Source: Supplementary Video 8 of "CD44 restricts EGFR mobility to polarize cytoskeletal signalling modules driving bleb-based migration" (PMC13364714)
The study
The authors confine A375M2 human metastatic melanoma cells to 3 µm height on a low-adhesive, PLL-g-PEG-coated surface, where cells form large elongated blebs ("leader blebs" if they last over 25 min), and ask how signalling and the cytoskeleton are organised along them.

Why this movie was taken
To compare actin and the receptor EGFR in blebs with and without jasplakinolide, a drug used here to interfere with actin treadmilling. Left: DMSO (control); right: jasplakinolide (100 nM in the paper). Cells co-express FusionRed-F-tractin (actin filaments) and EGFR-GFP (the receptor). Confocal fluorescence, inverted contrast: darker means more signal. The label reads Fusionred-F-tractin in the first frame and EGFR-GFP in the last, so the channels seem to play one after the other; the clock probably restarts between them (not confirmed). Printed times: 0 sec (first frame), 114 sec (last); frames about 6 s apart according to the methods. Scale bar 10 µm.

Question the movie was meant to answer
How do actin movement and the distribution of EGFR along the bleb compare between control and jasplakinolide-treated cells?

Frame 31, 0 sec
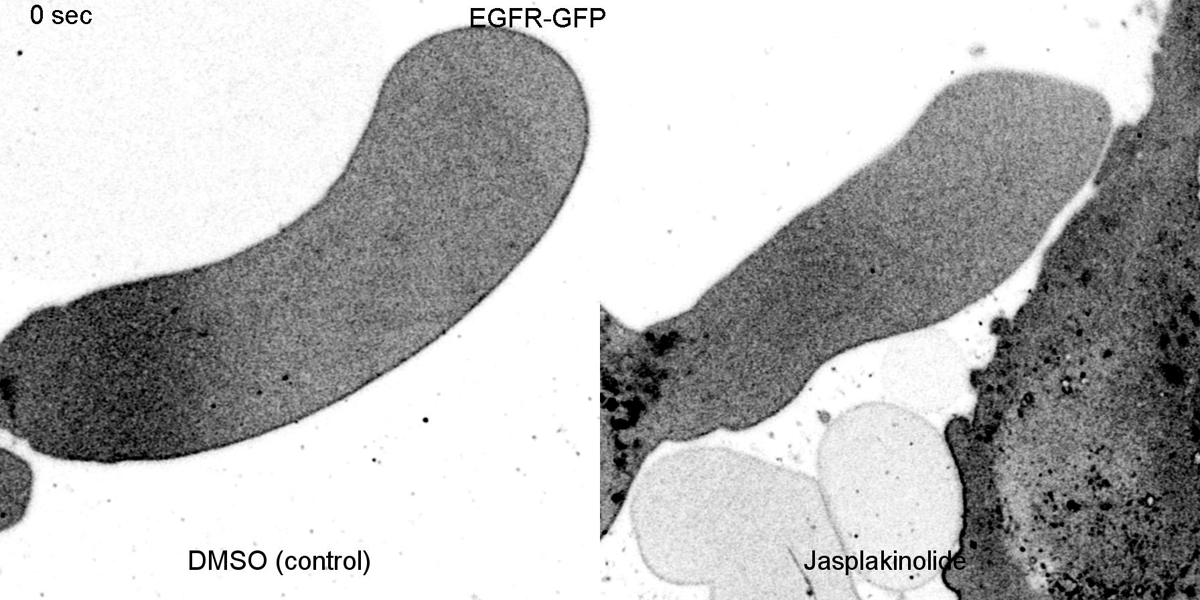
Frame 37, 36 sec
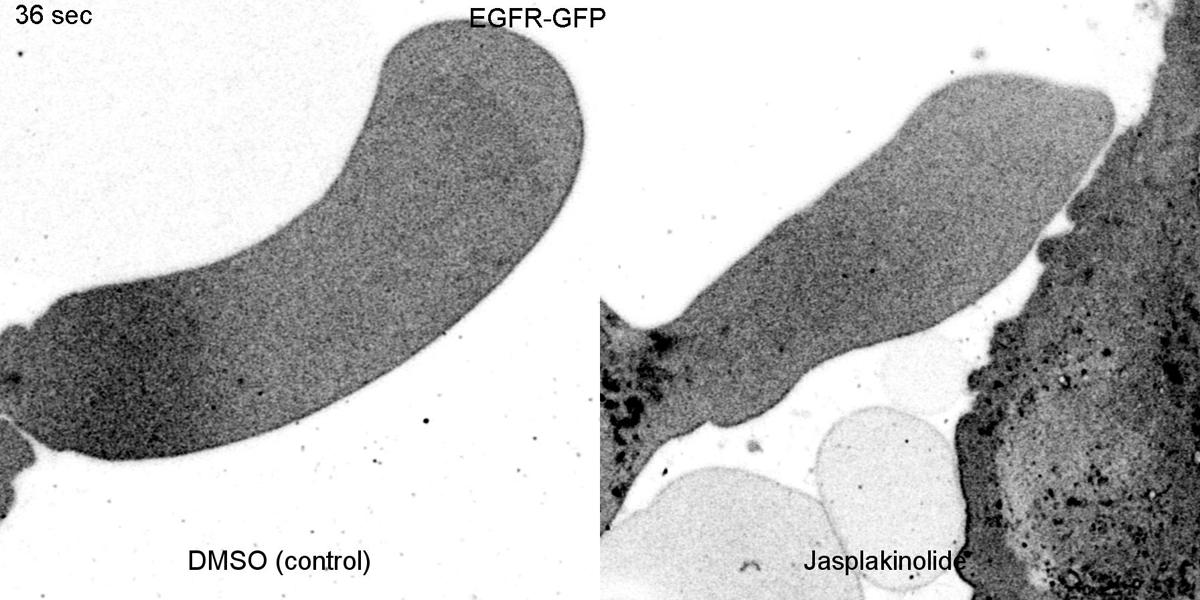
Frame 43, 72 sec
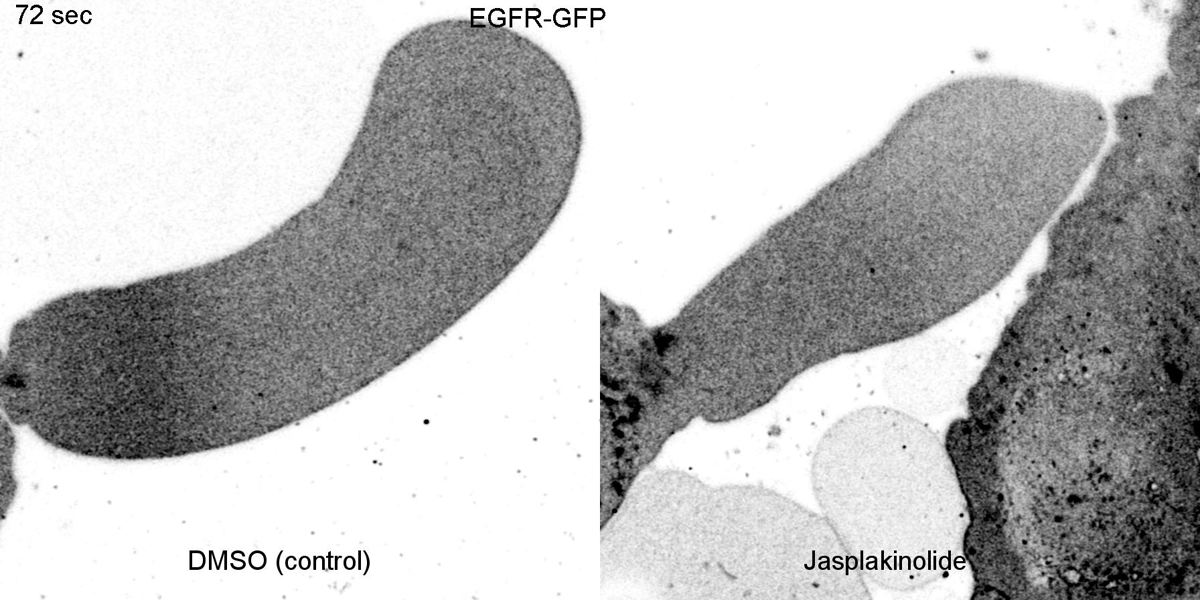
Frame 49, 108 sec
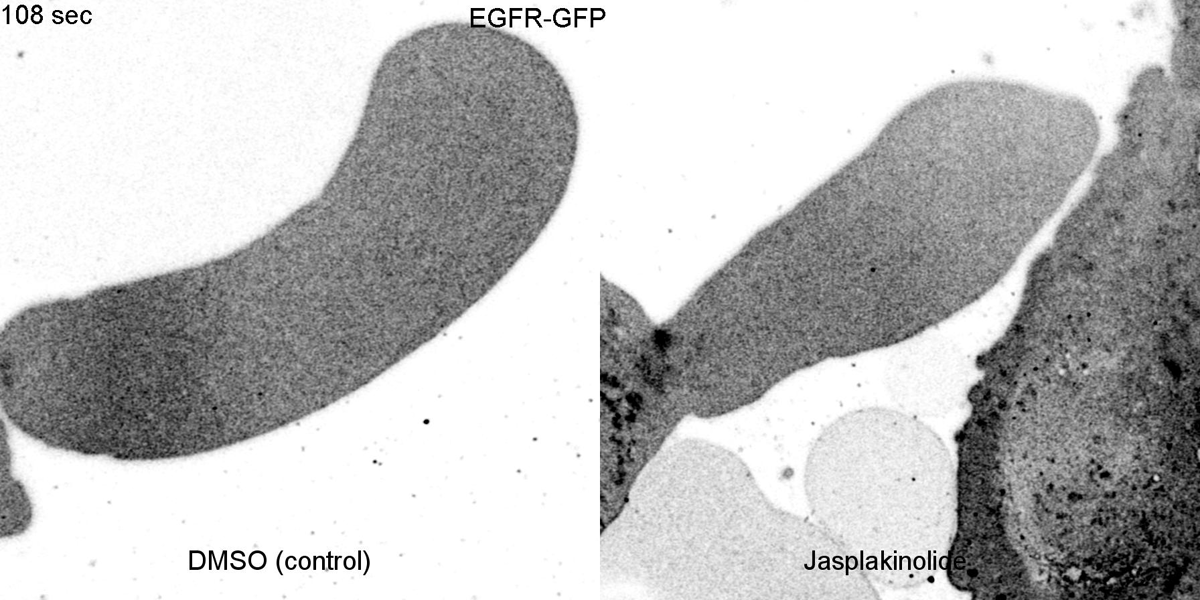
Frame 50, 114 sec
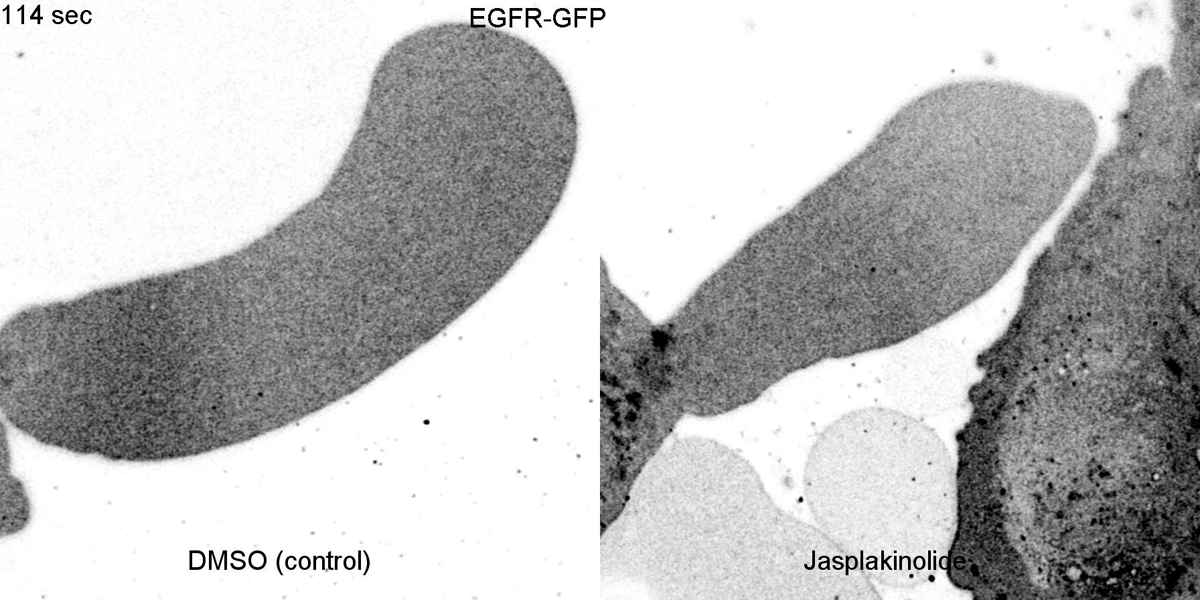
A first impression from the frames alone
The proximal EGFR excess fades by about half in two minutes without the edge moving or broadening. The excess above the distal level falls by roughly 40 to 50%, while the distal level hardly changes. Uniform bleaching would dim both in proportion, and forward diffusion should soften or shift the edge. Fading in place fits loss to the cell body, internalisation, opening of folds, or bleaching of an immobile proximal pool that is not replenished. The last would point to a receptor fraction trapped at the base.

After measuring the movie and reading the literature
Fading receptor zone probably reflects focus drift
In one control bleb the receptor-rich base loses about half its extra brightness in two minutes, but motionless specks on the same side of the picture dim too and the outlines blur, so a drifting, uneven focus is a likelier cause than receptor behaviour.

The deciding test cannot be run: there is no z-stack, focus record or membrane dye for this bleb. What follows concerns one control bleb.

Leader blebs carry more EGFR at their base than further out. In the control bleb of Video 8 this excess falls by about half in two minutes (63 to 31 units; base over distal 1.48 to 1.23), while the distal level holds and the edge stays within about 11 px without broadening. Saturation is 2% or less, and noise gives no sign of rescaled frames. The observation is confirmed.

The receptor explanation is not supported. A bleached, trapped pool should fade where EGFR is densest and slow with time. Loss is instead deepest at the neck, tapers across the boundary and accelerates. Outlines blur in 5 of 5 sectors of the bleb and the dark rim of a midplane section fades, so the optical section is probably changing.

Static specks give a partly independent check. Across 38 specks, brightness change follows horizontal position (rho = 0.72). Among 27 cell-free ones the trend is weaker but present (rho = 0.44, p = 0.02), with 5 of 6 on the left dimming. A plane through the specks predicts nearly the neck-to-tip pattern of EGFR loss; corrected base over distal ends at 1.52 (1.35-1.67). It also predicts stronger loss on the upper side of the base, seen in 3 of 3 bands.

Several measurements go against this reading. The distal outline blurs almost as much as the base yet does not dim, and Video 11's base outline widens without fading. F-tractin lacks the upper-lower trend, and its texture contrast stays flat. Specks scatter widely and exaggerate defocus. With cell-free specks alone the corrected ratio spans 1.24-1.76.

Other movies show no clear repeat: 0 of 3 control blebs. Video 9 and Video 11 keep their base/distal ratio in 8 of 8 region pairs (none falls more than 2%). In Video 12, 4 of 6 do, and the 2 that fall use a patch beside the deliberately bleached spot. The paper's base FRAP recovers about 80-90%, against a mostly immobile pool.

I judge focus drift about 70% likely. In this clip an end-to-end polarity index would shift from -0.17 to -0.07, a caution about choosing frames here; it says nothing about the paper's pooled result. I found no mention of the fade in the source, whose peer review file and reporting summary could not be read as text.

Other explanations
A. Bleached immobile basal pool: about 6%. For: distal membrane does not dim; the patch nearest the FRAP spot in Video 12 fades more (0.56) than distal (0.68). Against: base FRAP in the paper recovers about 80-90%, 4 of 6 region pairs in heavily bleached Video 12 show no selective loss, and loss here accelerates. B. Uniform bleaching plus forward leak: about 6%. For: total falls 7.5% while the distal sum rises by up to 3%, so the budget can balance. Against: loss is deepest at the neck, the edge does not soften, and D = 0.023 um2/s is slow for a zone about 15 um long (inference). C. Loss to the cell body, internalisation, unfolding, or a local change of bleb height at the neck: about 15%. For: neck-weighted loss; F-tractin also falls more at the base (0.66) than distally (0.76). Against: unrelated specks show the same field trend. D. Saturation, background subtraction or frame rescaling: about 3%; argued against by checks.
Tests that would separate these and could not be run: varied laser dose, membrane dye in the same bleb, photoactivated EGFR, z-stack.

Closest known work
PMC13364714 (source, opened): same bleb and receptor; reports slowed but largely recovering EGFR mobility at the base; does not describe the fade. PMC3415426 (opened, passages): bleaching during imaging can mimic an immobile fraction; same caution, but for FRAP and not for focus. PMC3557157 (opened, passages): spatial differences in fluorescence loss used to detect barriers, with a localised bleach; nearest to the first reader's idea. PMC6271172 (abstract only): bleaching kinetics by pixel. After these, nothing biological is left as new; what remains is a technical caution about one clip.

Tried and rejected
Saturation and per-frame rescaling. Bleaching plus forward leak: sums can fit, spatial pattern does not. F-tractin texture contrast as a focus measure: nearly flat, so it gave no support. F-tractin outline widths: widen in base and mid sectors but undefined in others. Jasplakinolide-panel specks: contaminated by cells and debris. F-tractin cross-axis test: no consistent trend.

